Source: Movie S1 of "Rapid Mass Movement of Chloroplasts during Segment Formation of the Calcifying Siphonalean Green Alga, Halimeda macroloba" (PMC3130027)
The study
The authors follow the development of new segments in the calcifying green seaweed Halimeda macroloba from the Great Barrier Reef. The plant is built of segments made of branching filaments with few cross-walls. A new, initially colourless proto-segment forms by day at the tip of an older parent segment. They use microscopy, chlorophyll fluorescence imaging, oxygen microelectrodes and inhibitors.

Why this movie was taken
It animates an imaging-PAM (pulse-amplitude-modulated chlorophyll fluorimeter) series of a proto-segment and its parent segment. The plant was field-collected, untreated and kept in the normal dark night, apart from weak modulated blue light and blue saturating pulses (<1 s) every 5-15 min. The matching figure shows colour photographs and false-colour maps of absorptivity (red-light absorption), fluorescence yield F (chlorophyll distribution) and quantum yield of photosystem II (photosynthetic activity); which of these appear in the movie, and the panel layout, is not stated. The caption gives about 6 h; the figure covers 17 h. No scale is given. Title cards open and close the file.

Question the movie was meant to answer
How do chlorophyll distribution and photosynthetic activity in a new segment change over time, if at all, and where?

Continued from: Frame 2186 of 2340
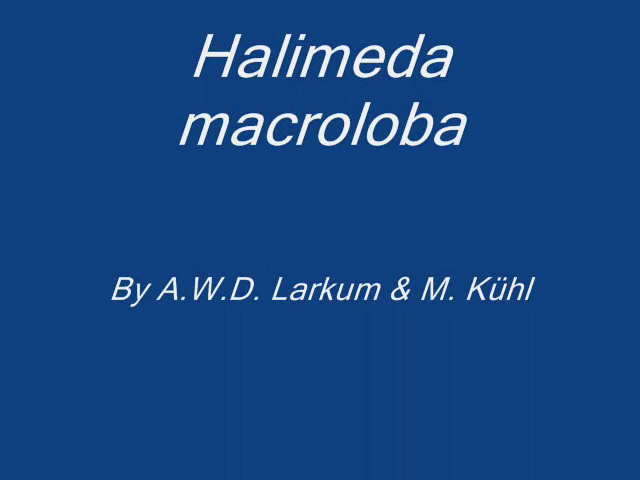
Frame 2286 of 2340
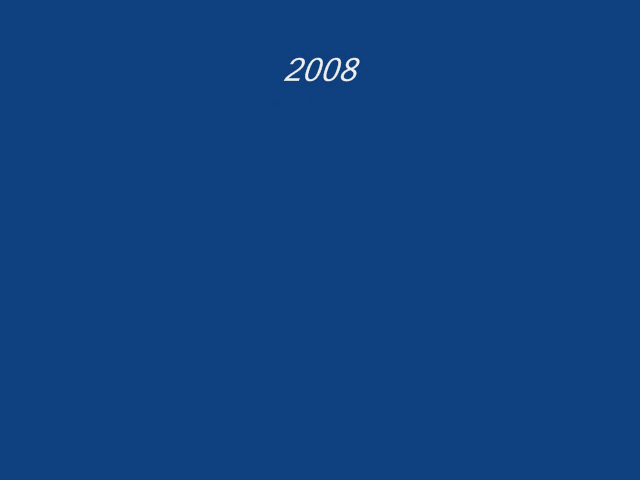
The alga does not return: only the last credits and a date scroll past, so the parent and the two proto-segments show no further change.

One alternative deserves more weight than earlier notes gave it. In other work on Halimeda, chloroplasts in mature segments withdraw from the surface utricles into inner siphons at night and move back out before dawn. Some of the rise in F could therefore reflect plastids already inside the proto-segments moving outward, where they are more easily excited and detected. Their colourless start and the large gain make this unlikely to be the whole explanation. The parent's F did rise through the lag and level off soon after the blades began to green, which is what such a return could look like there, though a change in quenching would do the same.

The movie thus shows dim, base-weighted chlorophyll signal becoming a near-complete filling of both new segments. Because they share a parent, they are not independent replicates, and photosystem II activity and plastid origin remain untested here.

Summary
Halimeda builds each segment from branching siphons with few cross-walls, so the parent's cytoplasm may continue into its proto-segments. Fluorescence yield F, which the maps appear to show, mainly reports chlorophyll. The movie plays 61 maps evenly, or 5 h at the stated 5 min each. Two proto-segments on one parent began with weak, base-weighted F and changed little for about 80 min (frames 241 to roughly 740). F then rose in their stalks and cores and spread into the flanks and distal lobes over about two hours, reaching lobed margins by frame 1441. For the remaining 100 min the blades brightened more slowly but steadily, without a plateau and still below the parent. The parent was not constant: its F rose through the lag, levelled soon after greening began, dimmed in part of its centre during the main filling and declined slightly at the end. Chloroplasts moving from the parent along shared siphons would explain the filling well, but plastids greening in place along an age gradient, or moving outward from inner siphons, remain possible. Most of the spread probably reflects pigment filling existing colourless tissue, with little growth.

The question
The movie answers this partly. Chlorophyll signal clearly increases in both new segments during the night: it is weak and mostly basal in frames 241–541, rises in stalks and cores by 841, spreads distally by 1141, reaches the margins by 1441 and strengthens inside them through 2041. The distal centre and outer flank of the larger proto-segment stay weakest. F can also change with quenching, and the parent's early rise may be such a change, but the blades' gain continues for hours after the parent has levelled. Photosynthetic activity is not answered, because no quantum-yield map is recognisable. Nor does the movie settle plastid origin: no parent loss mirrors the gain, though dense tissue could hide one.

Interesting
First, the proto-segments leave the lag within about 10 to 15 min of each other, the smaller first, as the parent's own rise in F nears its end. The shoulder beneath the larger one dips and recovers just before that outgrowth greens. A shared cue, such as a clock or a parental signal, could release plastid movement or maturation across the plant. I am confident of the timing but not the cause, and the dim shoulder has a suspiciously straight edge; many plants imaged in extended darkness or on shifted light cycles would test it.

Second, the filling front moves about twice as far in the larger outgrowth as in the smaller during frames 841–1141, so both fill together. That is not what a front of organelles at one fixed speed would obviously do. It could mean that supply or maturation scales with segment size, or that the tissue simply crosses a detection threshold together; tracking individual chloroplasts across the node by microscopy would distinguish these. The dimmer band at the junction, clear only in the smaller outgrowth, is the place to look.

Third, filling is uneven: faint streaks fan from the stalks at frame 1141, and weak patches keep their places as everything brightens. Siphon bundles may supply separate territories. I hold this loosely, since thickness or calcification could mimic it; cutting single bundles and mapping the siphons afterwards would test it.

